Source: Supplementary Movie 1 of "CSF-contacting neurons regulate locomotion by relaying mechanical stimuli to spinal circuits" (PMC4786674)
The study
The authors examine CSF-contacting neurons (CSF-cNs), which surround the central canal of the ventral spinal cord, in zebrafish larvae. They study the cells' structure, their calcium activity and their role in locomotion.

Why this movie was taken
It is part of the basic description of the cell's apical structures, which include a cilium and microvilli. The file's caption says a CSF-cN in vivo in a 4 dpf larva. However, the frames show one round, isolated-looking cell on a plain background, so the file may instead be the companion movie (Supplementary Movie 2): a CSF-cN dissociated from 4 dpf pkd2l1:GCaMP5G or pkd2l1:tagRFP larvae, plated in artificial CSF, identified by its fluorescence and imaged three hours after plating. Which of the two it is remains unsure. The picture is a single greyscale panel, apparently transmitted light, with no coloured marker. There are 100 frames of 100 by 100 pixels; frame interval and scale are not given.

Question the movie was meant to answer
Is the cilium of a CSF-cN still or moving, and if it moves, in what way?

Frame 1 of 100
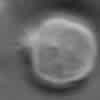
A single CSF-contacting neuron appears to have come to rest as a rounded soma that keeps one specialised pole: its bright-edged outline is smooth and nearly circular except for a stubby, bright protrusion on one flank. The protrusion is probably the apical extension. In the intact larva these GABAergic sensory neurons sit around the ventral central canal and push this extension, with its microvilli and cilium, into the CSF, while an axon runs within the cord. Other work shows that they respond to spinal bending, that this needs the channel Pkd2l1, and that they feed the signal to locomotor circuits.

The plain surroundings, with no canal wall or neighbouring cells and no visible axon, favour a dissociated cell, whose soma would round up once it lost its attachments. The unbroken outline suggests intact membrane, though transmitted light cannot prove health.

The experiment asks whether the cilium moves. Axonemal dynein would drive a regular, repeated bend from a fixed base, whereas a passive cilium would only jitter or drift with the fluid. No separate ciliary shaft is resolved here; the faint blur and dark spot beyond the protrusion could be ciliary or microvillar, or compression, and a single frame cannot reveal motion.

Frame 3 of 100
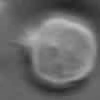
The neuron has probably swung its cilium into view. A thin, tapered process now reaches outward from the protrusion, as a dark streak edged by a faint bright line, where the two earlier frames showed only a small dark spot and blur at the tip. The soma outline, the internal granularity and the protrusion itself stay put, so the whole cell has not drifted or rotated; only something slender anchored at this pole has changed. This strengthens the reading of the protrusion as the apical pole.

The streak appears within a single frame step. If frames are closely spaced, that is far too fast for a cilium to assemble, and fits a shaft already present moving into the focal plane. Dynein-driven bending could do this, but so could fluid pushing a flexible, passive cilium while the soma stays attached. Compression may also have hidden the faint shaft earlier. One appearance cannot establish beating; repeated returns to the same positions would.

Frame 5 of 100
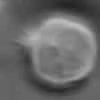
The neuron is holding its slender apical process in the outward position it reached at frame 3. The streak looks shorter and softer in frames 4 and 5, but it keeps the same slant away from the soma, and the bright edge above it stays drawn out to a point, unlike the blunt tip of frames 1 and 2. If this is the cilium, its shaft is still extended along the axis of the protrusion; the loss of length at the far end is probably the tip tilting out of focus, or compression blurring its faintest part.

The soma and protrusion stay fixed, so the process alone has changed position. A single excursion that lasts several frames is less like frame-by-frame noise and suits a dynein-driven bend, though a passive shaft pushed by fluid could be held out in the same way. Whether it returns, and on what schedule, would separate beating from a one-off displacement.

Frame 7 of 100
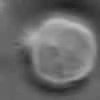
The process now swings back toward the neighbouring flank of the soma, ending its first outward excursion. The protrusion's pointed, bright tip in frame 5 softens in frame 6 and is gone by frame 7, when a short dark streak between two faint bright lines lies beyond the blunter end, closer to the flank. The change runs in one direction over two frame steps, which fits a shaft sweeping sideways, or tilting through focus, better than a structure shortening.

The cell has therefore gone from a flank-side position in frames 1 and 2 to an outward one from frame 3, and back again, all around one fixed base. Axonemal dynein could drive both strokes, but a passive shaft in moving fluid could do the same, and compression blurs detail this fine. One round trip does not make a rhythm, and microvilli at this pole could also contribute to the changing edge.

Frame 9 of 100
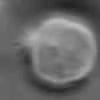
The apical process lingers on the flank side before its next move. The short dark streak beyond the protrusion, with its faint bright borders, stays in nearly the same place in frames 7 and 8, and by frame 9 it has perhaps begun to edge outward again, by an amount barely above flicker.

If the streak is the cilium, this slow stretch after the quick swing at frames 6 to 7 could be the turning point of a beat, where a dynein-driven shaft slows before reversing, or a passive shaft settling in still fluid. A shaft moving mainly through the focal plane could also look still, and compression can carry faint detail unchanged from frame to frame. Evenly paced movement is not supported by this stretch, though without the frame interval the length of the pause is unknown. The soma stays anchored, and the small tonal changes inside it show no clear movement of its contents.

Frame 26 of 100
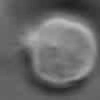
The neuron's apical process is now repeating its swing, which makes a motile cilium the likelier reading. It reaches outward from frame 11 to 14, returns to the flank side from 15 to 19, reaches outward again from 20 to 22 as a dark, slanting line, and is back on the flank side by 24. With the first excursion at frame 3, the outward swings begin about 8 to 9 frames apart, from the same base and to about the same place.

A shaft bent alternately by axonemal dynein would do this; random buffeting would not be expected to keep such even spacing, though fluid that oscillates could. The process is faint in frames 25 and 26, where the whole image turns blocky, but it had already returned before that, so the return itself is not a compression effect. The soma stays round and still throughout, so the motion remains confined to something slender at this pole, probably the cilium with microvilli adding to the frayed edge. I cannot yet follow a bend along the shaft.

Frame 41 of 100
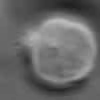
The neuron goes on swinging its apical process through the same two positions at nearly the same pace. It reaches outward at frames 28 to 30, lies on the flank side from 31, reaches outward again at 37 to 39 as a sharp, drawn-out tip, and by 40 to 41 is once more a short dark streak between two faint bright lines near the flank. Outward swings began at 20, 28 and 37, so the interval is still 8 to 9 frames. Retracing one path from one base on a steady schedule favours a cilium driven by axonemal dynein over random buffeting, although a passive shaft in oscillating fluid could look similar.

Between frames 33 and 36 the process creeps outward before the larger step at 37, so this is a slow part of the stroke rather than a stop. The step coincides with a blocky image at 37, which may exaggerate its abruptness, but the swing at 28 had no such coincidence. The soma keeps its shape and attachment, with no sign of swelling or blebbing. The bend along the shaft remains unresolved.

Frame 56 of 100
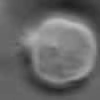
The neuron makes two more outward swings with its apical process, keeping the rhythm going. The process reaches outward at frames 45 to 46, swings well toward the neighbouring flank of the soma by 48 to 50, where a small dark mark lies close to it, then reaches outward again as a dark slanting line at 52 to 53 and is back on the flank side by 55 to 56. The swings at 37, 45 and 52 begin 8 and 7 frames apart, much as earlier ones did.

The blocky image at frame 49 falls in the flank-side phase, whereas the one at 37 fell in an outward phase, so compression is not what sets the position. Seven outward swings at nearly even spacing over a fixed soma strengthen the case for dynein-driven bending from one base, although steadily oscillating fluid could still move a passive shaft. Without a frame interval the rate per second is unknown. The soma and protrusion look unchanged, so the movement continues without visible damage to the cell.

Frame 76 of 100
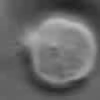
The neuron keeps beating its apical process, and the two directions of the swing now look different in speed. The process creeps outward from the flank side over frames 56 to 60, is outward at 61 to 63, and returns within about two frames; it then creeps outward again from 66 to 70, is outward at 71 to 73 as a dark slanting streak, and is back on the flank side by 75 to 76. A slow approach and a quick return would suit a dynein-driven beat with unequal strokes, or a rotating shaft seen partly from the side.

These swings begin at 61 and 71, 9 to 10 frames apart, slightly longer than before, but the difference is only a frame or two. The blocky images at 61 and 73 fall in outward phases, so they may sharpen the streak without creating the cycle. The soma and protrusion at frame 76 match frame 56. If this is the dissociated cell, no tail bends or neighbouring cilia are there to push the process, which favours its own axonemal dynein. Flow in the dish remains untested.

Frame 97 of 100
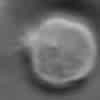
The neuron still beats its apical process, with two further outward swings since frame 76 and no lasting change in the cell. The process is outward at frames 79 to 81 and drops to the flank side by 82 to 83. It then climbs back slowly, frame after frame, until it reaches outward again at about 90 to 93, when a dark streak between faint bright lines lies beyond the tip. By 94 to 97 it is flank-side once more. This is the clearest case yet of a slow outward approach followed by a quick return, and it passes through the intermediate positions in order, as expected of one shaft sweeping from a fixed base.

The swings begin at 79 and about 90, so this cycle, at 11 frames, is the longest so far; the pace varies somewhat from beat to beat. Sustained movement favours an axoneme powered by dynein, which would make this sensory neuron's cilium motile, though flow remains untested. The blocky images at 85 and 97 both fall in flank-side phases, while those at 61 and 73 fell in outward ones, so their 12-frame spacing does not set the rhythm. The shape of the bend along the shaft remains unresolved.

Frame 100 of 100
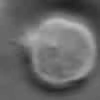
The neuron ends the movie with its apical process on another outward swing, away from the neighbouring flank of the soma. At frames 97 to 98 only a faint bright line with darkening beneath it lies on the flank side of the protrusion. At 99 a dark streak between two faint lines appears just beyond the tip, and by 100 it is a compact dark spot slightly farther from the flank. The image is recovering detail after the blocky frame 97, which may sharpen the streak, but the swing begins 9 frames after the last, as the rhythm would predict.

This direction is opposite to the sweep at frames 5 to 7, as expected of a cilium swinging both ways on a fixed base. It is the twelfth outward swing, so the beat has run from start to end at about one cycle every 9 frames. With the soma still round and anchored, the whole movie favours a motile cilium, probably driven by dynein. It does not exclude flow, or show the bend along the shaft.

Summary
A CSF-contacting neuron is a GABAergic sensory cell that, in the larva, pushes an apical extension with microvilli and a cilium into the central canal. Here the soma stays round and fixed from frame 1 to 100, without swelling or blebbing, and keeps the stubby protrusion that is probably its apical extension. Only a slender process at this pole moves.

The process beats throughout. It alternates between a position nearer the flank of the soma and a more outward one. Outward swings begin near frames 3, 11, 20, 28, 37, 45, 52, 61, 71, 79, 90 and 99: twelve swings, 7 to 11 frames apart and 8.7 on average. The soma interior does not share this rhythm. Compression refreshes every 12 frames, in both phases of the swing, so it does not set the rhythm. Axonemal dynein probably powers the movement; in other work the CSF-cN cilium has a central pair of microtubules (PMC5428266) and is described as motile (PMC10617989).

This is probably the dissociated cell. The companion file, although captioned in vitro, shows a fluorescent, pear-shaped neuron with a neck and apical bulb, as expected in the intact cord, so the two files may be swapped.

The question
If the process is the cilium, it is moving: it swings back and forth on a fixed base, roughly periodically, in every part of the movie. The steady soma rules out whole-cell motion, and twelve evenly paced repeats make random jitter very unlikely. Oscillating flow is not excluded, though a dissociated cell would lack tail bends and neighbouring cilia to cause it. I cannot tell a planar beat from a rotating one, since the shaft may also tilt through focus. Without a frame interval I can give no frequency in hertz. The process passes through intermediate positions in order, which suggests the beat is sampled often enough, but aliasing of a faster beat is not excluded.

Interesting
1. The swing is uneven. The process spends about five frames of each cycle on the flank side and about three outward, and in several cycles it creeps outward slowly (56 to 60, 66 to 70, 83 to 89) but returns within two or three frames. This could reflect unequal strokes, or a tilted rotation seen side-on. Moderate confidence; high-speed imaging of a labelled cilium at several focal depths would distinguish them.

2. Cycles average 9.4 frames after frame 52 against 8.2 before. The difference could easily be chance with only eleven intervals, but falling ATP or changing calcium could also slow the beat. Low confidence; longer recordings of many cells, with ATP imaging and calcium manipulation, would test this.

3. If this is the dissociated cell, the neuron keeps its apical extension, and probably a working cilium, without tissue contacts. Polarity and beating would then be maintained by the cell itself. Moderate confidence; apical and axonemal markers would test identity, and comparing dynein-deficient cells in still fluid would test active beating. Simultaneous GCaMP imaging could ask whether the beat affects calcium entry through Pkd2l1, which this movie cannot show.

